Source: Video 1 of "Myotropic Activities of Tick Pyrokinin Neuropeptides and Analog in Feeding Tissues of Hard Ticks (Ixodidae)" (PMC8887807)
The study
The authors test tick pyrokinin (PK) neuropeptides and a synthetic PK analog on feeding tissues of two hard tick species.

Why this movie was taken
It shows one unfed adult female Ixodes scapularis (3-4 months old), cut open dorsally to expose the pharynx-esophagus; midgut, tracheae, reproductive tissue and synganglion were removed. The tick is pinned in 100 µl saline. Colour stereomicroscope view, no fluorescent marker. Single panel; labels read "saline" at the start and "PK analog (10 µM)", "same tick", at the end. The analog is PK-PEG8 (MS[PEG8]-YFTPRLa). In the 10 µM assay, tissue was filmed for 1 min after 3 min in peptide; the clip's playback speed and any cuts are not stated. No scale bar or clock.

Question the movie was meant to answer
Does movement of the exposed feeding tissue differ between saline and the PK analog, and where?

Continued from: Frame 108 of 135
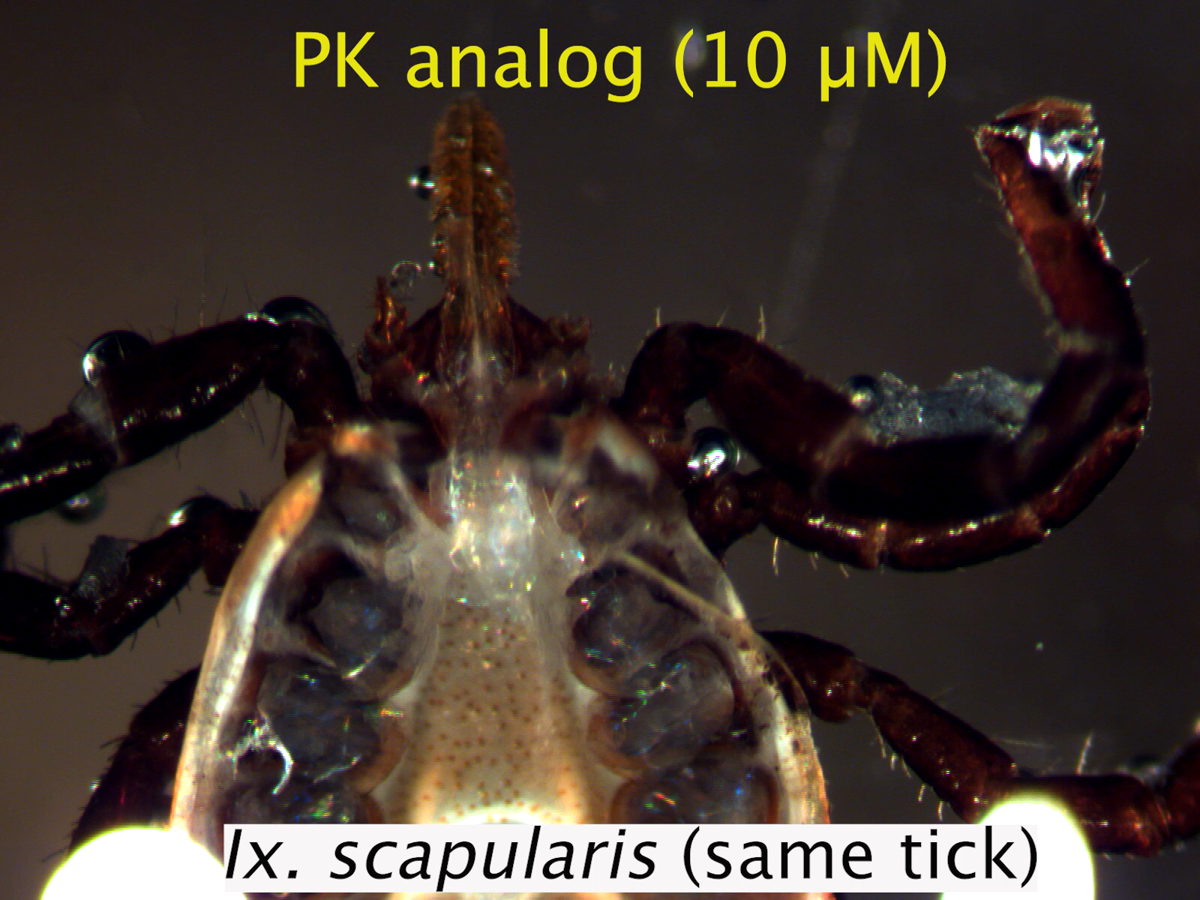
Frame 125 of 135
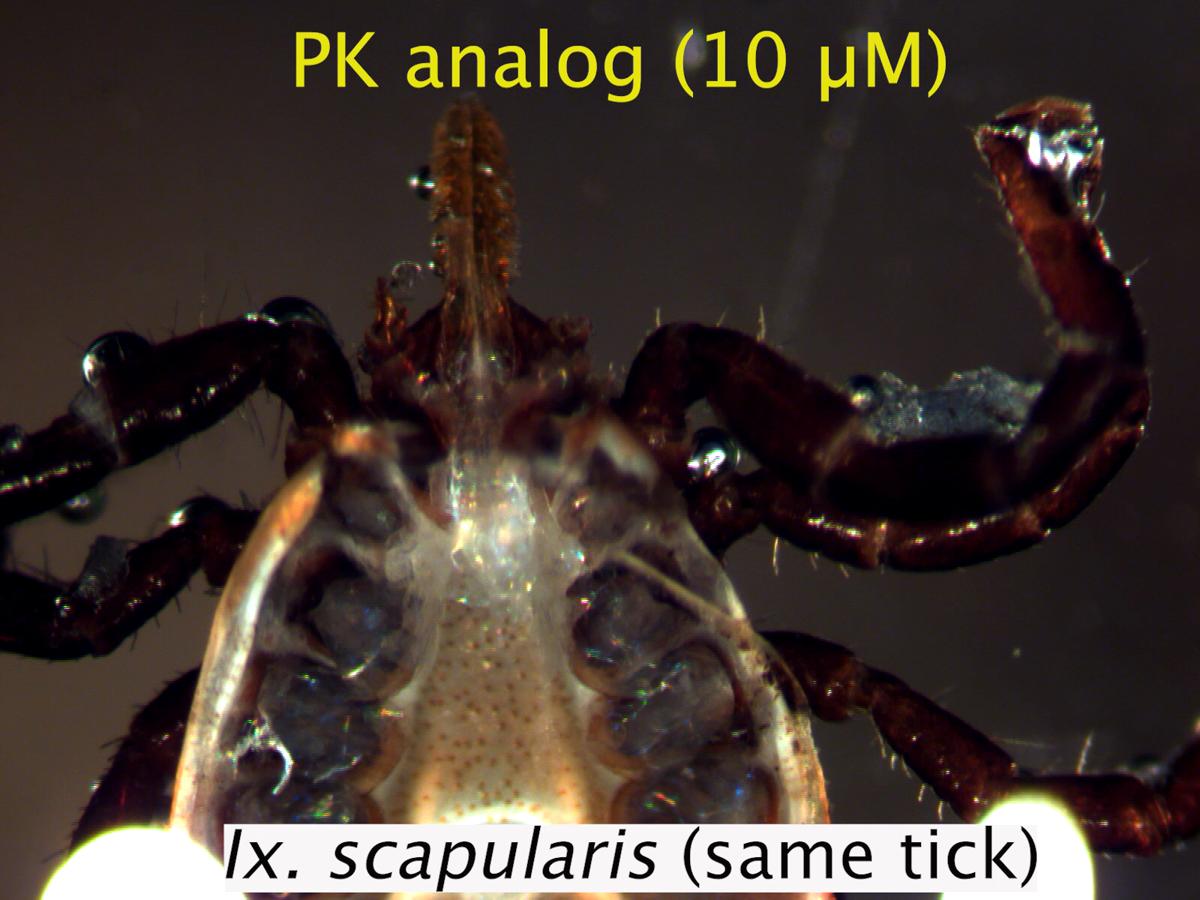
The pharynx goes on flexing under the PK analog, without sign of fatigue. Between frames 116 and 117 its rear part shifts abruptly to one side, and a similar quick shift comes the other way by frame 124; between these its inner bands keep moving. The esophagus leans to one side for several frames up to frame 116, swings back by frame 122 and out again by frame 124. The hypostome stays still, and the coxal tissue and body wall keep their pattern.

Quick displacement and recovery, repeated in the same tissue, fits bursts of brief muscle contraction. If pyrokinin receptors cause it, repeated calcium rises in the fibres or release of transmitter from surviving nerve endings are both possible. Without the synganglion, the muscles that open the pharynx may lack the timing needed for an ordered stroke, which could explain vigorous movement without visible pumping. There is no progressive shortening, so the muscle relaxes between contractions.

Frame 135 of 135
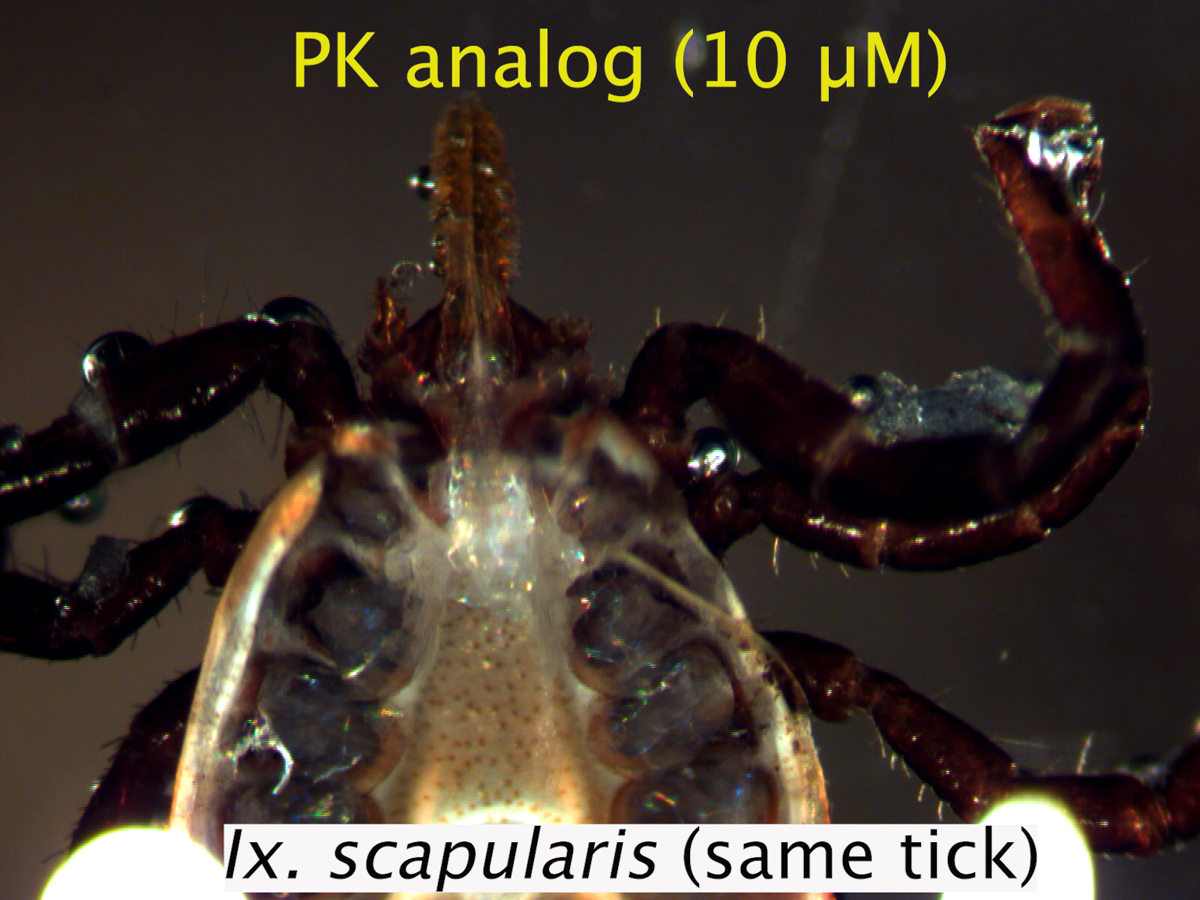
The pharynx is still contracting when the PK analog record ends. Its inner bands continue to shift and return, and the esophagus makes another swing near frame 131 and starts outward again at frame 135, while the hypostome and coxal tissue keep their place. A speck drifting slowly beside the legs shows that the fluid moves, but its steady path does not match these quick, reversing displacements.

Against the saline baseline the difference is clear and local. The pharynx went from stillness to near-continuous movement, and the esophagus from occasional swings to almost constant motion, with no general leg muscle excitation or contracture. Pyrokinin receptors in the feeding muscle or its surviving nerve endings probably explain this, since the synganglion is gone. The frames show no ordered pumping stroke and cannot give a true contraction rate. With one tick and no vehicle control, peptide action cannot be fully separated from effects of time or handling.

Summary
In a tick's feeding pump, dilator muscles open the pharynx to draw in blood, and their relaxation lets it squeeze the meal into the esophagus (PMC6957509). The synganglion normally times this, but here it is gone, so any movement must come from the muscle itself or from surviving nerve endings.

In saline (frames 1-52), the pharynx was still, but the thin esophagus behind it swung sideways four clear times, near frames 9, 18, 33 and 40, by up to about its own width. At frame 54 the movie cut to a title card, leaving the first minutes of PK analog exposure unseen. Under the analog (frames 74-135), the pharynx moved in nearly every frame, its inner bands shifting by up to about half an esophageal width and recovering. The esophagus swung back and forth with few pauses. The hypostome and coxal tissue held still. No contracture or ordered pumping stroke appeared. Times are frame numbers only, since real durations are unknown.

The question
Yes, in this tick. The clearest difference is in the pharynx just behind the capitulum: no visible displacement in saline, repeated displacement under the PK analog, with frame-to-frame change nearly four times higher. The esophagus already moved in saline, in isolated swings; under the analog about two-thirds of frame-to-frame steps showed appreciable movement, against about two-fifths before, and outward swings numbered about eight in 62 frames against four in 53. Coxal tissue stayed equally still in both, and particles drifted at similar speeds, so neither a shifting preparation nor fluid flow explains it. A true contraction rate cannot be given, because movement may outpace the frames and playback speed is unknown. With one tick and no vehicle or inactive-peptide control, the peptide is the probable cause, not a proven one.

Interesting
1. The esophagus moves in saline without the synganglion, while the pharynx does not. Esophageal muscle may have its own activity or local nerve supply, and the pharynx may depend on a command that the analog partly replaces (moderate confidence in the movement, low in its cause). Blocking nerve conduction or transmitter release, in saline and then in peptide, would separate muscle from nerve.

2. Pharynx and esophagus move together only loosely under the analog. Separate fibre groups may fire without central timing, giving flexing rather than sucking (low confidence). Faster filming or calcium imaging, with the synganglion attached and then cut, would test this.

3. The front legs change posture between the recordings, and the esophagus comes to rest about one tube width aside. Handling during solution exchange is likeliest; a response during the unseen interval is possible (low confidence). Filming continuously through peptide addition, with a vehicle exchange as control, would tell.

